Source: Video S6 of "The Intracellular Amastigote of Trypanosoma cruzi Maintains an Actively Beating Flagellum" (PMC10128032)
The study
The authors use live imaging of the amastigote, the short-flagellum stage of the parasite that replicates in the cytoplasm of mammalian host cells, to examine its flagellum inside host cells and after isolation from them.

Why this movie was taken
Most of the intracellular imaging uses human dermal fibroblasts; here the host is a mouse epithelial cell. The parasite is a Tulahuén strain amastigote expressing SMP1-1-GFP, a flagellar-targeted GFP (green), so the green signal reports the flagellum; the parasite body and host cell are not labelled in the frames shown. According to the caption, the additional green signal above the amastigote is the flagellum of another amastigote. No drug treatment is mentioned. Single panel, live fluorescence imaging in one 2D view. The printed clock runs from 0.0 to 70.8 s; with about 469 distinct frames this suggests roughly 0.15 s per frame (inferred, not stated). Scale bar 2 µm. Time after infection is not stated for this movie.

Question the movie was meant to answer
How does the amastigote flagellum behave over time inside a mouse host cell, and is this comparable to what is seen in human cells?

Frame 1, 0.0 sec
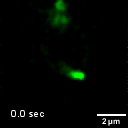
The amastigote is the replicating intracellular stage of *T. cruzi*, lying free in the cytoplasm of, here, a mouse epithelial cell. Its flagellum is built on a microtubule axoneme anchored at a basal body near the kinetoplast, and it passes through the flagellar pocket so that only a short tip protrudes. In trypomastigotes and epimastigotes, dynein-driven bending of a long flagellum propels the cell; the amastigote's stub cannot do that job and has traditionally been regarded as non-motile. SMP1-1-GFP is targeted to the flagellum, so changes in its position or shape over seconds will show whether the flagellum bends, or whether the whole parasite is simply carried about by the host cytoplasm.

At time zero the flagellum lies at one end of the parasite, its strongly labelled segment about 1 µm long and tilted to the side. A dimmer stretch continues inward, probably the proximal flagellum within the pocket, slightly out of focus or carrying less reporter. Very faint signal curves around a dark space roughly 3 µm across, probably reporter at the surface of the otherwise unlabelled body. The patches beyond the opposite end belong to another amastigote's flagellum. One frame cannot reveal movement, so this is the reference posture.

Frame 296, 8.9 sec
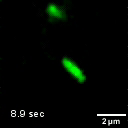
The amastigote is actively beating its flagellum inside the mouse cell. The inner end stays within a few tenths of a micrometre, as expected for a flagellum anchored in its pocket, while the tip sweeps more than 1 µm. The flagellum reaches its outward posture about eleven times in these 8.9 s, roughly once every 0.8 s but at uneven intervals. Between 1.6 and 2.8 s, for example, a sideways rod becomes a spot, points outward, swings back to the side and curves outward again. The spots return to a straight rod about 2 µm long within 0.1 to 0.2 s. An axoneme cannot shorten and regrow that fast, so the flagellum is probably tilting out of the focal plane.

Host-driven drift should carry base and tip together, and the faint body outline stays in place, so dynein-driven bending is likelier, though some body rocking remains possible. The dim proximal stretch at time zero was probably out of focus, since the whole length labels brightly in many later postures.

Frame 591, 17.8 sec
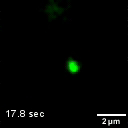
The amastigote slows its beat and spends much of this interval with the flagellum tipped out of view, broken by brief strokes. At 10.3 s the proximal half holds its earlier slant while the distal half turns to the side and dims, probably by leaving the focal plane. Sliding of axonemal doublets by dynein would create such a bend part-way along an anchored shaft, which rocking of the body alone would not.

From 12.0 to 15.3 s the flagellum is mostly a compact spot, extending only for about 0.1 to 0.2 s near 13.1 and 14.3 s. The spot lies about 0.7 µm out from the inner end, so the distal part probably points along the viewing axis rather than the whole flagellum pivoting at the pocket. From 15.4 s it beats again: outward and sideways by 15.5 s, a brief spot, a lasting outward curve from 16.4 to 16.9 s, a straight 2 µm rod to the side, and a spot once more at 17.6 to 17.8 s. Quiet spells with single strokes between them suggest that dynein activity comes in bursts.

The neighbour's flagellum fades over several seconds, probably by leaving focus.

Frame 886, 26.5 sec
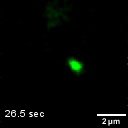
The amastigote's flagellum beats slowly and then goes nearly quiet. From 18.7 to 20.2 s the proximal half keeps its slant while the distal half stays to the side and dim, probably leaving focus. The shaft straightens by 20.6 s, points outward from about 20.8 to 21.4 s, and is back at the side by 21.6 s. The inner end stays within about 0.3 µm throughout, so bending of the outer shaft, most simply by dynein sliding, still explains this better than passive carriage by the host cytoplasm.

From 22.3 to 24.0 s the flagellum holds one short, oval posture without any resolved stroke, so this is a real pause of about 1.7 s in the projected view, with its distal part probably tilted out of the plane. It lengthens partly near 24.2 to 24.5 s and again between 25.2 and 26.0 s, each time with a dim tip, and returns to the oval. These weak excursions suggest a damped or incompletely activated beat. The parasite does not travel. The neighbour's faint flagellar signal changes shape, but is too blurred to show beating.

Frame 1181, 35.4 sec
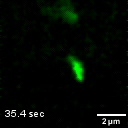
The amastigote's flagellum passes from another long pause into a sustained bout of beating. It shortens to an almost round spot and stays so until 28.8 s, probably pointing along the viewing axis. It then curves outward at 28.9 s, swings to the side as a 2 µm rod by 29.2 s, and is compact again from 30.0 to 31.4 s.

From 31.6 s the flagellum swings freely between outward and sideways, turning by roughly 50 to 70° and reaching the outward posture five times in less than 4 s, with a spot at 34.2 to 34.4 s. The inner end shifts by no more than about 0.5 µm. Opposite curvatures on a nearly fixed base fit dynein activity shifting around the axoneme better than body rocking, though the shift is inferred. Pauses of more than 1 s followed by strokes well under 1 s apart suggest that the beat is switched on and off rather than running at one frequency.

The neighbour's flagellar signal shifts and gathers into a brighter patch; it may be moving too, but refocusing could explain this.

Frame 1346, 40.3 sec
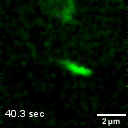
The amastigote's flagellum repeats a cycle with a consistent order: to the side, along the viewing axis, outward, and back to the side. Its outer shaft holds the outward bend until 36.2 s, then swings about 50° to the side by 36.6 s. It collapses to a spot at 37.4 to 37.7 s, reappears curved outward at 37.8 s and is sideways again by 38.0 s. After a partial outward swing near 38.5 s, the same sideways, spot, outward order recurs at 38.9 to 39.2 s and at 39.7 to 40.1 s.

A shaft flexing to and fro in one plane need not leave the focal plane always at the same point of its stroke. The ordered cycle therefore suggests that the tip travels round a loop, as it would if dynein activity moved around the axoneme, although rhythmic rolling of the body could contribute. The parasite shows no sustained travel over these seconds.

The neighbour's flagellar signal repeatedly changes slant while this one stays focused, making movement there more likely than refocusing of the whole field.

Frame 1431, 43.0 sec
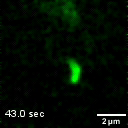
The amastigote's flagellum makes one partial and two full outward strokes, now staying in the imaging plane. It swings only part-way outward at 40.6 s, then from its sideways posture at 41.2 s it turns about 60° and points outward by 41.5 s. It is back at the side by 41.8 s, waits there until 42.4 s, and turns outward again, reaching a curved, fully outward posture at 43.0 s. The waiting time between strokes varies much more than the stroke itself, as expected if the dynein-driven bend is triggered intermittently.

Reversed curvature on one anchored shaft supports dynein sliding that shifts between sides of the axoneme. These strokes pass directly between the two postures without a spot, so the out-of-plane part of the beat is not obligatory. The proximal stretch steepens too, so bending near the pocket or slight body rocking could contribute.

The neighbour's flagellum sharpens into a short rod near 41.7 s, then blurs while this one stays focused, so it is probably moving independently.

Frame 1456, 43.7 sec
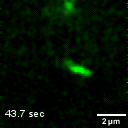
The amastigote's flagellum makes one return stroke here, sampled closely enough to follow its course. The flagellum holds its outward curve until 43.2 s, swings about 35° by 43.4 s and another 45 to 50° by 43.6 s, then stays sideways. The tip covers about 1.1 µm in the fastest 0.2 s, while the inner end stays within roughly 0.3 µm.

At 43.4 s the shaft is mostly straight with only its tip still lagging outward; by 43.6 s it curves slightly the other way. Dynein sliding switching sides probably drives this, with elastic recoil of the bent axoneme perhaps helping. The tip lag could reflect viscous drag or a bend moving outward, which so short a shaft cannot separate. Hold, stroke and hold suggest an intermittent beat rather than a steady oscillation.

The neighbour's flagellum flips its slant between 43.2 and 43.4 s, then shortens to a spot on its own timing. This strengthens the case that it beats too, and that shared host motion is not the cause.

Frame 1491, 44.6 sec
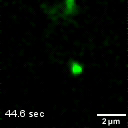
The amastigote's flagellum makes an outward stroke in two steps, then bends or tilts out of the imaging plane. From its sideways hold, the shaft swings about 25 to 30° by 43.8 s and straightens, pauses through 44.0 s, then curves so that its outer half points outward at 44.2 s. It turns part-way back by 44.5 s while appearing to shorten, and within the next 0.1 s or so becomes a compact, bright spot.

The spot sits about 0.8 µm out from the usual inner end, over the former mid-shaft, as expected if the outer flagellum now points along the viewing axis. The darker background fits display scaling to reporter stacked along that axis. The beat is therefore probably not confined to one plane, although slight rolling of the body could also tip a planar beat out of view.

The neighbour's flagellum reverses its slant between 44.2 and 44.4 s and stays elongated at the end, which argues against lost focus across the field.

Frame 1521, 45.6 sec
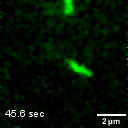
The amastigote's flagellum swings back into the imaging plane, makes one fast sideways stroke, and settles into smaller bends. By 44.9 s the compact spot has become a shaft bent part-way along, with its outer half pointing outward, which supports the earlier reading that it had tilted along the viewing axis. The outer half then rotates about 50° by 45.0 s and nearly as much again by 45.1 s, carrying the tip about 1.6 µm while the inner end stays within roughly 0.3 µm. Dynein sliding switching sides, perhaps helped by elastic recoil, is the likeliest drive.

The shaft returns only part-way and straightens by 45.4 s, curves slightly at 45.5 s, and is nearly straight again at 45.6 s. These 10 to 20° changes could be weak, incomplete beats.

The neighbour's flagellum also flips its slant between 44.9 and 45.1 s. That timing alone would permit a shared disturbance, but its later swing back does not match this flagellum's changes.

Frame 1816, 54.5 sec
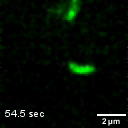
The amastigote's flagellum returns to large strokes at once, so the small bends just before lasted well under a second and were a brief lull, not a loss of motility. It curves outward by 46.0 s, shortens for an instant at 46.2 s, curves outward again and is back at the side from 46.8 to 47.6 s. From 48.2 s the ordered cycle resumes: a spot, an outward curve at 48.5 s to the far side of the base, sideways by 49.3 s, a spot at 49.7 s, and outward at 49.9 s. Spots near 51.5 and 53.6 s are again followed directly by outward bends and then by a sideways posture, reached once more at 54.5 s with its distal half curved the other way.

The recurring order supports a tip that circles rather than flexing in one plane. Such vigour after nearly a minute implies that ATP keeps reaching the axonemal dyneins. In other work, the *T. cruzi* amastigote axoneme keeps its central pair and dynein arms (PMC10470501), whereas the *Leishmania* amastigote axoneme lacks the central pair (PMC4682162).

The neighbour's flagellum stays elongated at 51.5 s, arguing against field-wide defocus.

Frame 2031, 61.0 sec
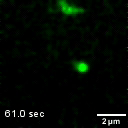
The amastigote's flagellum runs through repeated, well-resolved cycles. The outer shaft curves outward near 55.2 to 55.4 s, lies sideways until 56.3 s, shrinks to a spot at 56.6 s, points outward at 56.9 s and is sideways at 57.2 s. It then goes straight outward at 57.7 s, returns to the side, and at 59.0 s and 60.4 s shortens before pointing outward at 59.2 and 60.5 s. The outward postures come 0.9 to 1.6 s apart, and the interval ends in a spot at 61.0 s.

The flagellum shortens after a sideways posture and before an outward one in all three completed passes, so the tip appears to go round in one sense. The spots lie about 0.7 µm from the inner end, where the dim proximal stretch meets the bright outer shaft; the flagellar pocket may restrain that stretch while dynein sliding bends the free part beyond, though the pocket is unlabelled.

The neighbour's flagellum is compact at 58.8 s while this one is extended, then sharply bent at 61.0 s while this one is compact. This bend is the clearest evidence yet that the neighbour's flagellum deforms independently rather than merely drifting.

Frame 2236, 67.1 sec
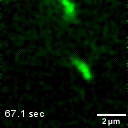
The amastigote's flagellum completes a cycle, falls nearly quiet for about 3 s, and then starts again. From the spot at 61.0 s it curves outward at 61.3 s, lies to the side as a 2 µm rod at 61.9 s and is compact again by 62.4 s. Until 65.2 s it only drifts between a spot and a short sideways oval, so no full stroke occurs and the outer part probably stays tilted out of the plane. It shrinks to a spot at 65.4 s, flicks outward at 65.6 s and is sideways by 65.9 s, so the rod seen at 66.0 s belongs to a new stroke and is not a slow return to the plane. By 66.5 s it has turned outward once more and keeps a reduced outward bend to 67.1 s.

The neighbour's flagellum keeps changing between extended, bent and compact postures during this flagellum's quiet spell, so the pause is not imposed by something the two share.

The parasite still does not travel appreciably, so the beat may serve something local. In other work, amastigote flagella contact host mitochondria (PMC10286712), and sweeping could promote such encounters, but mitochondria are unlabelled here.

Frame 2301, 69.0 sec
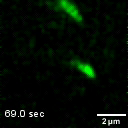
The amastigote's flagellum returns part-way from its outward bend and drops into another low-amplitude phase, while the neighbour's flagellum beats strongly. The outer shaft turns about 30° sideways between 67.1 and 68.0 s, passing through a shorter oval at 67.7 s that probably reflects a brief tilt out of the plane. It swings roughly 15° outward again by 68.4 s and then barely changes to 69.0 s. The inner end stays within about 0.3 µm, so these are probably weak or incomplete dynein-driven strokes like those near 45.5 s, though small body rocking could cause turns of this size.

The neighbour's flagellum is sharply bent at 67.4 s, compact at 68.0 s and extended again by 68.4 s, its visible end moving nearly 1 µm in 0.4 s. Such different amplitudes at the same moment suggest that each parasite sets its own beat activity, perhaps through local ATP, calcium or cAMP signalling, none of which is reported here.

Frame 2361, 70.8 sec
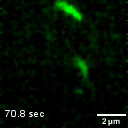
The amastigote's flagellum leaves its quiet phase, which has lasted about 2 s, tilts out of the imaging plane and makes a renewed outward bend. It changes little until 69.4 s, flattens and shortens by 69.6 s, and is compact from about 69.7 to 70.2 s. By 70.3 s it has flicked outward, and it still curves that way at 70.8 s, so a spot leads into an outward stroke here as in earlier cycles. The shaft dims within about 0.2 s of that flick, probably because it lies partly out of focus; bleaching would not act so abruptly.

The neighbour's flagellum is also a spot at 70.2 s, but bends while extended at 69.8 s and stays compact at 70.6 s, so the overlap does not imply a shared cause.

Irregular, three-dimensional bending, most simply driven by dynein, thus persists to the end. Body outline and flagellum have together crept sideways by only about half a micrometre in 70.8 s, too little and too slow to count as swimming, and host or stage drift could explain it. The amastigote's flagellum is motile in this mouse cell; whether its beat matches that in human cells needs a direct comparison, and its function remains open.

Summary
The amastigote keeps a short flagellum anchored at its basal body. In the mouse epithelial cell, SMP1-1-GFP shows this flagellum beating throughout the 70.8 s movie. Its inner end usually stays within about 0.5 µm while the outer shaft swings between sideways (0.0, 43.7 s), outward (35.4, 70.8 s) and compact postures (61.0 s). The compact spots probably mark an outer flagellum pointing along the viewing axis, since the full rod, about 2 µm long, returns within 0.1 to 0.2 s.

The flagellum reaches the outward posture about 49 times, roughly 0.7 per second, at intervals from 0.4 to more than 4 s (median 1.2 s). Fast strokes carry the tip more than 1 µm in about 0.2 s (43.3 to 43.6 s, 44.9 to 45.1 s). Quiet spells separate the bouts (22.3 to 24.0, 27.1 to 28.8, 62.4 to 65.2 and 67.2 to 69.5 s). Later cycles usually run in one order, sideways, spot, outward, sideways, so the tip probably circles in three dimensions. Dynein-driven sliding is the likeliest motor, though dynein is not imaged. The neighbour's flagellum also bends, on its own timing. The parasite creeps only about half a micrometre, which host or stage drift could explain.

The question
The movie answers the first half clearly. The amastigote flagellum bends actively and irregularly inside a mouse cell, with bouts, pauses and out-of-plane strokes. Mid-shaft bending on a nearly fixed base and the neighbour's independent timing make drift or host-cell motion a poor explanation, although slight body rocking remains possible.

The second half can be judged only in kind. The same study's movies from human fibroblasts show the same behaviour: bending on a stable base, tips leaving the focal plane, and irregular strokes between holds. In the Y and CL Brener strain movies I counted roughly 0.4 to 0.7 large excursions per second, close to the rate here, but with other parasite strains. The human-cell movie of the Tulahuén strain samples only every 1.1 s, too slowly to give a rate. With a few flagella and mismatched strains and frame rates, equal frequency, amplitude or waveform cannot be claimed.

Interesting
1. The beat is intermittent, with holds of up to about 2 to 3 s between bouts. Dynein activity may be gated by calcium, cAMP or ATP, or the host cytoplasm may resist the shaft. I am sure of the pauses in the projected view, but not of their cause. Faster volumetric imaging, calcium or cAMP sensors, and comparison with isolated amastigotes would test this.

2. The beat has a handed order. Counting successive postures, the order sideways, spot, outward, sideways outnumbers its reverse about 60 to 7, and most strongly after 31 s. This suggests a circling tip, perhaps from dynein activity travelling around the axoneme, but body rolling could add to it. I am confident of the order in projection; the three-dimensional path is inferred. Volumetric imaging with a basal-body marker would test it.

3. The shaft bends repeatedly about 0.7 to 0.9 µm from its visible inner end, where a dim stretch meets the bright outer part. The pocket may restrain the proximal flagellum; this is a guess. Labelling the pocket collar, with electron tomography, would test it. Neighbouring flagella show no simultaneous correlation here, suggesting control within each parasite; tracking many pairs could reveal occasional coupling.

